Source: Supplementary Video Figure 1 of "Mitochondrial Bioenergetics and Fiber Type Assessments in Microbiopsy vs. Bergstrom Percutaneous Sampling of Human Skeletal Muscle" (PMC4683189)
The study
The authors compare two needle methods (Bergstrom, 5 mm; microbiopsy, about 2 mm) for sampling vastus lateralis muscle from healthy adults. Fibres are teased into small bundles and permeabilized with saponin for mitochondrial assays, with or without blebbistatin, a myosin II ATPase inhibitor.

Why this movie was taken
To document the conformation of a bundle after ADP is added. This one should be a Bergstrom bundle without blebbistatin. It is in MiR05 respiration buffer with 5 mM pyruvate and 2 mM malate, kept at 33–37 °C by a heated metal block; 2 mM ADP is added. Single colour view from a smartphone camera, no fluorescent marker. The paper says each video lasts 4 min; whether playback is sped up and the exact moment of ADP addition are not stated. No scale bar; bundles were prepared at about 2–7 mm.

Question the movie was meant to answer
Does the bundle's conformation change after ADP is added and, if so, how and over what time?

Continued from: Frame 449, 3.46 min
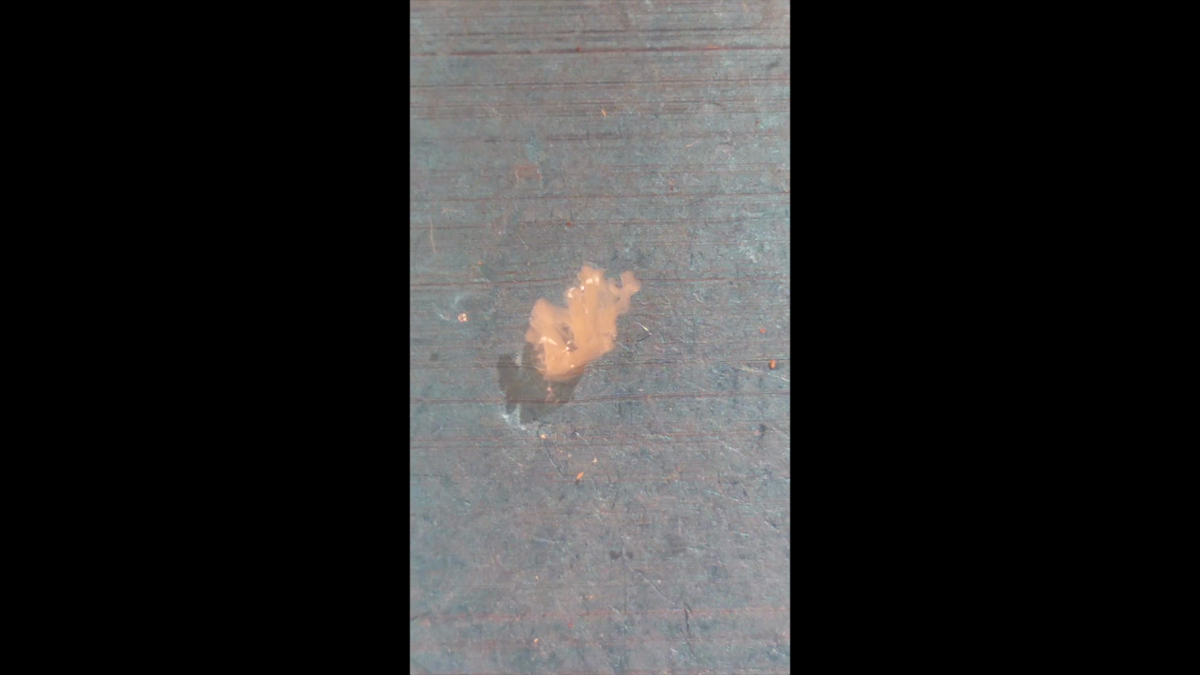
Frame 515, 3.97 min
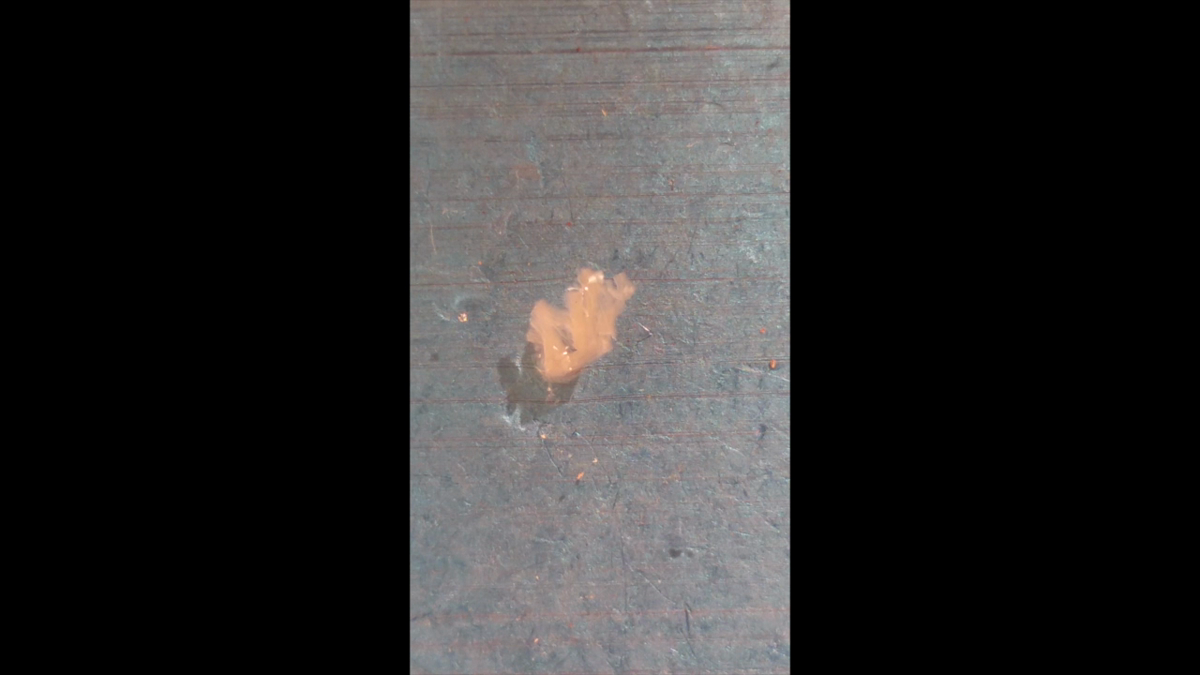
The bundle is still shortening slowly as the recording nears its end. The hooked strand draws in by about 3% of the bundle's span, at a steady rate and with no pause, and its tip closes toward the upright fascicle. The free corner of the V's lower limb also moves in by between 1 and 2%, and the upright's top settles slightly. The V's bend shifts back a little toward the bundle's shadow along with the upright, so sinking or tilting may contribute, but the hook also moves relative to its neighbour. The specks' shadows drift the opposite way, arguing against flow carrying it in.

Some myosin is therefore probably still cycling, which needs ATP, with ADP slowing detachment. The combined span of V and upright is nearly constant now, whether balanced, in rigor or slack.

Overall, the slender strand changed fastest, within the first 0.8 min or so. The thick fascicles shortened steadily until about 1.4 min, then ever more slowly, losing about a third of their combined span, and the bundle never clearly re-extended. The timing fits ADP-triggered contraction, though without a blebbistatin-treated bundle alongside, this movie cannot prove that myosin caused it.

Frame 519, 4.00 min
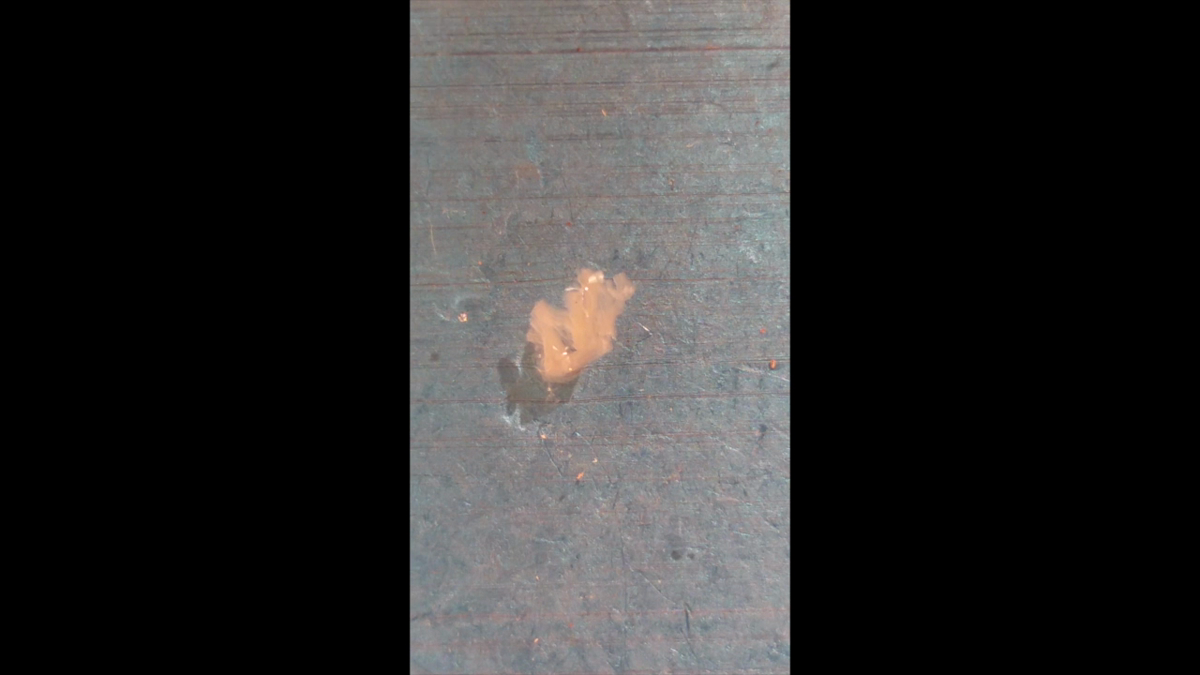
The bundle holds its contracted shape over these last two seconds or so. The hooked strand stays folded in toward the upright fascicle, and the V keeps its limbs and the gap between them. The small brightness changes on the tissue come with the light across the scene, so they do not report a change in the fibres.

At the creep rate seen up to 3.97 min, shortening would be too small to resolve here, so the pause does not show that contraction has finished. It excludes only a visible twitch or recoil. Some myosin in the thin strands is probably still cycling slowly with ADP delaying its release, while rigor-like bonds or slack fibres with nothing to re-extend them could hold the rest.

The recording therefore ends with the bundle compact and not re-extended, and with no demonstrated endpoint. Whether its mitochondria are still phosphorylating ADP cannot be read from its shape.

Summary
Permeabilized muscle fibres let ADP reach both mitochondria, which can convert it to ATP using pyruvate and malate, and myosin, which can pull on actin if the thin filaments are switched on. At 0.00 min the fibres were mostly extended, with one long, slender strand trailing free. Drops, presumably ADP, were released at 0.08–0.09 and about 0.12 min, and their flow first displaced the tissue. By 0.60 min the slender strand had curled back with about half its earlier visible length, partly by folding. By 0.71 min it lay folded across the upright fascicle; its tail and elbow then drew toward each other from opposite sides. The thick fascicles shortened at a steady pace until about 1.4 min. After that the whole bundle kept shortening, ever more slowly: the bend of the V rose until a little after 3 min, while its free corner and the hooked strand were still drawing in near 4 min. Nothing clearly re-extended. ADP-biased cross-bridges, cycling slowly on locally made ATP, are a probable cause; in skinned pig heart muscle, ADP raises force at very low calcium (PMC9737397). Rigor-like bonds could hold part of the final shape.

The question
Yes. The bundle changed from an open, extended arrangement at 0.00 min to a compact, folded one by 1.39 min, and it was tighter still at 2.47, 3.04 and 4.00 min. Its overall visible span fell to less than half, mostly because the slender strand retracted; the combined span of the V and upright fascicles fell by about a third. The strand's change came mostly within about 1.2 min of the first drop, but only about half of the thick fascicles' shortening had occurred by 1.4 min. The rest followed as a continuous, slowing creep with no demonstrated endpoint. The movie answers the change and its time course clearly, within the uncertainty of playback speed, but the cause only partly. The drops are unlabelled, flow and tilt contributed, and this movie has no control. In the paper's second movie, a teased bundle given a similar drop spread its outline by about 30% instead of drawing in, so a drop does not by itself compact a bundle. That one may be the blebbistatin-treated bundle, but its frames carry no label.

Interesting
First, the slender strand moved earlier and more than the thick fascicles, which nevertheless kept shortening for minutes. Faster ADP entry could explain the order, but so could lower mechanical resistance or greater sensitivity to flow. I am moderately sure of the order and unsure of the cause. Bundles of graded thickness, with vehicle-only drops and sarcomere-length imaging, would test it.

Second, the slender strand folded into a hook that kept changing after the specks nearly stopped at about 1.75 min, while its tail closed on the hook from the other side. Fibres may shorten unequally across a strand, perhaps through fibre-type differences or dissection damage. My confidence is low to moderate. Side-view imaging, then myosin-isoform staining of the same strand, would test it.

Third, the gaps between fascicles closed, mostly by about 1.2 min, and stayed closed. Compaction could lengthen diffusion paths for oxygen and ADP, and so alter apparent mitochondrial kinetics. I am fairly sure of the closure, but the consequence is a guess. Respiration could be measured while filming, with and without blebbistatin and at several oxygen levels.

